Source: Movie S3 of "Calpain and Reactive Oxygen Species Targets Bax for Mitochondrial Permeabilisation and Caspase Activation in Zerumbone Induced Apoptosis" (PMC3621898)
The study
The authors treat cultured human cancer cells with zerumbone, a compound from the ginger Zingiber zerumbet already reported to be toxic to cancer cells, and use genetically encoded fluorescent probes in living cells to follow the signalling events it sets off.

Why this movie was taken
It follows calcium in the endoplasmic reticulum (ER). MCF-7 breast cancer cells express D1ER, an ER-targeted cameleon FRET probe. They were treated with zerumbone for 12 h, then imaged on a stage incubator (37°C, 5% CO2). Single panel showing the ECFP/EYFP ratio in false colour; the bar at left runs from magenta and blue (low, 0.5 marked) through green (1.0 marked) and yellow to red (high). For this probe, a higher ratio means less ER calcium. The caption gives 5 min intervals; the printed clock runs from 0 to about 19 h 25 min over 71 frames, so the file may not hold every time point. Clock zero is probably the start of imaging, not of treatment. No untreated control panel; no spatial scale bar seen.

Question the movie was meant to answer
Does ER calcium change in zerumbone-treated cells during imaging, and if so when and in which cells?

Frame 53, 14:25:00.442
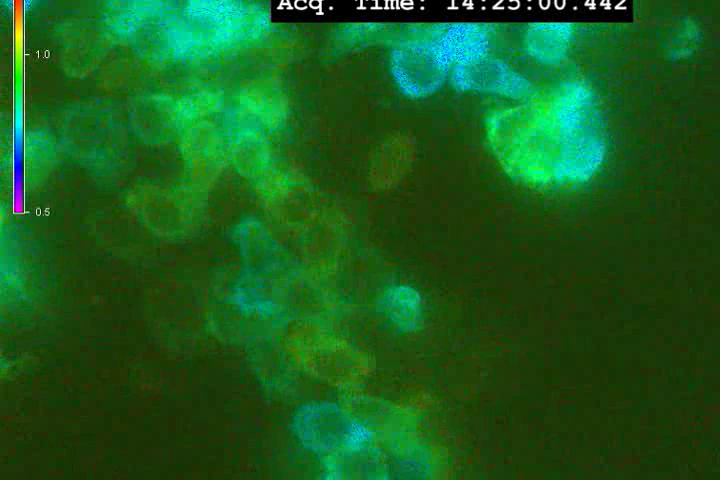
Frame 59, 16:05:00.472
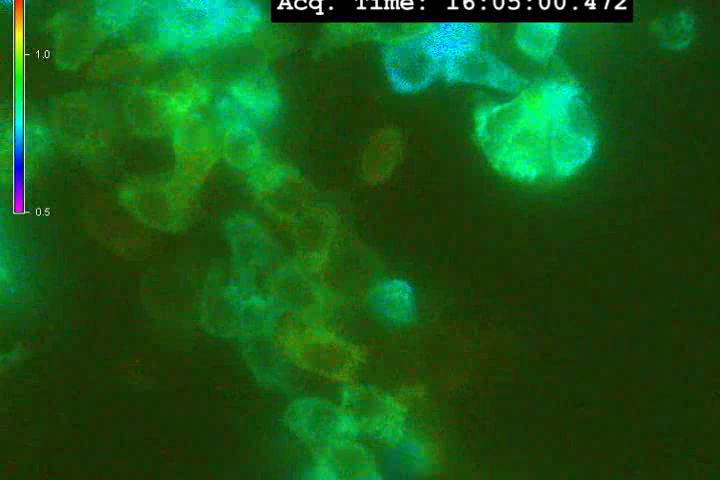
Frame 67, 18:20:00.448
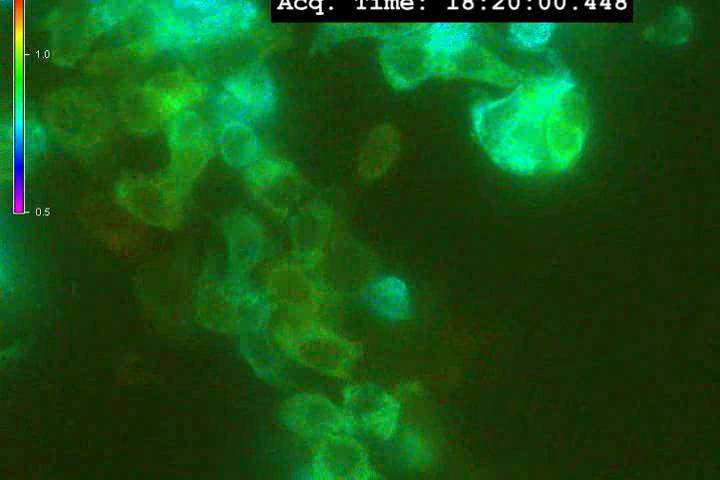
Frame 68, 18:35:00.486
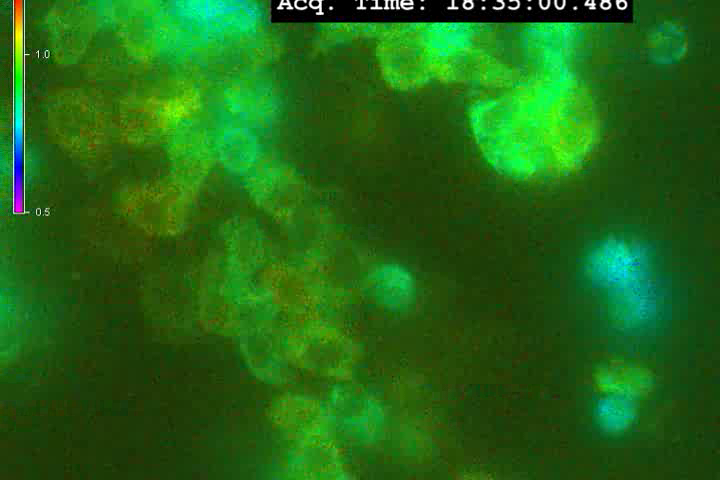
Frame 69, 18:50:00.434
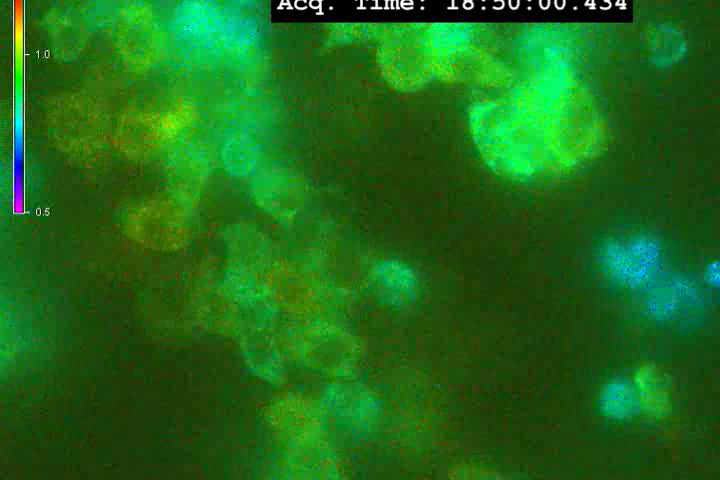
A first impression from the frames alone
Touching cells take turns losing ER calcium, and their order reverses across one sharp boundary. Seen: after a joint rise from about 10:50, the inner flank reaches about 0.87 by 13:35 while the outer flank waits near 0.8 to 0.82. The outer-flank cell then matches its neighbour at about 16:40 to 17:00 and passes it (0.88 by 17:45), while the inner flank drifts down to about 0.84. The boundary stays sharp and later resolves as a seam. Established: bleaching, focus and medium changes should push adjacent cells in the same direction. Inference: each cell has its own threshold for store failure, and the first to fail can partly refill or settle at a lower store level. Cells of one island in the same drug bath then differ in timing by hours. Overlap or thickness changes in the rounding mass are the main alternative.

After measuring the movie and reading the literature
Neighbouring drug-treated cells lose ER calcium signal asynchronously
In one clump of drug-treated breast cancer cells, the reporter for calcium loss from the endoplasmic reticulum rises first in one cell and hours later in its neighbour, which ends slightly higher; this lasting swap was seen in 1 of 2 cell pairs followed, and a true calcium cause is untested.

Cells dying under a drug rarely do so in step. The question is whether two touching MCF-7 cells lose the ER calcium signal one after the other, with their order reversing across a sharp border.

What could not be tested comes first: raw channels, optical sections, calibration and a vehicle control are absent. Reconstructed channels both rise as cells round rather than moving reciprocally. Calcium is therefore unproven.

The reversal itself is in the pixels, in 1 of 2 cell pairs followed. The inner flank climbs from 0.825 to 0.880 by frame 52, then slips to 0.846 at frame 67; the outer lobe waits near 0.81-0.825 until frame 58, then reaches 0.887. The difference runs from +0.065 to -0.041 against a jitter of 0.0034. All 50 shifted region placements, and brightness-matched pixels, give both signs. Matching delays the crossing from frames 61-62 to 63-65, so its exact time depends on the analysis.

Several measurements go against the first wording. The border is sharp (12-15 px) in most frames while the inner flank leads, but afterwards no stable step remains: beside the seam the cells differ by 0.016, and much of the late difference is a gradient. The outer apex ridge never overtakes, although the outer body below it does. The second pair, which does not touch, rises early and late but only converges. A peak with fall-back appears in 3 of 9 regions; 6 of 9 end at their maximum.

Simple artefacts do not explain the swap. Before frame 68 the field has almost no net drift, with patches moving both ways. Unsubtracted background makes dim areas read high, and its decline may supply roughly a quarter of the inner flank's fall (my calculation), but both signs survive correction. Frame 68 is a field-wide jump and is excluded. Overlap in this widefield image is not excluded.

A failure threshold and refilling are therefore conjecture; what is seen is asynchronous ratio change with one crossing. The source paper reports averages and a rise in all cells before rounding, and Fig 5E shows this field at 0:10 and 18:10; Figs S1 and S2 concern other experiments. The nearest paper opened reports variable onset of ER calcium release in rotavirus-infected cells; only the rank swap in one clump is left as new.

Verdict: a real but small crossing of ratios in one clump, a new instance of familiar cell-to-cell asynchrony, with modest interest.

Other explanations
1. Overlap or thickness change in the rounding mass, one cell sliding over another: about 0.25. For: widefield; low-ratio bright ridge; apex does not overtake; late gradient. Against: near-fixed seam, lobe outline followable from frame 55 to 67, signs survive brightness matching. Not excluded. 
2. Unsubtracted background and brightness: under 0.1 as sole cause. For: ratio correlates with brightness at -0.72 to -0.82; falling background explains by my calculation about 0.006, roughly a quarter of the inner fall; matching delays the crossing by 1-3 frames. Against: both signs persist. 
3. Common bleaching, drift, focus or medium shift: below 0.05 before frame 68. Median field change 60 to 66 is -0.0025, with patches of both signs. 
4. Saturation: display-saturated pixels at most 7% inner, 3% lobe; camera saturation untestable. 
5. Non-calcium probe change (EYFP quenching or acidification, probe loss): untested, shares the asynchrony; up to 0.2 as cause of the ratio change.

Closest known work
Nearest: PMC6658527 (passages opened): single-cell ER calcium imaging in rotavirus-infected cells, variable onset of ER release between cells, no return to baseline. Same: asynchronous ER store loss. Differs: virus, faster sampling, another sensor, no neighbour-order reversal. Left as new: only the rank swap in one zerumbone-treated clump. 
PMC3621898 (source, opened): same movie, mean ratio rise only. 
PMC6303304 (passages opened): time to death after drug varies between isogenic leukaemia cells, sisters correlated; no ER calcium. 
PMC5038697 (passages opened): D1ER has two Kd values and variable in situ calibration. 
PMC10928192 (search result only): heterogeneous TNF fate. 
No report of neighbours swapping ER calcium order turned up.

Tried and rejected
Background as sole cause: rejected, signs persist. Brightness difference: rejected as sole cause. ROI choice: 50 of 50 placements agree. Common field drift: rejected before frame 68. Convergence to a mean: early rise does not predict later change (r = -0.08, 278 blocks). Sharp boundary after the swap: not found. Reconstructed reciprocal channels: not reciprocal, undecided because rounding raises both. My earlier statement that only the lower lobe overtakes: corrected. The first 61-to-67 map included frame 68 by indexing error; replaced by a check.

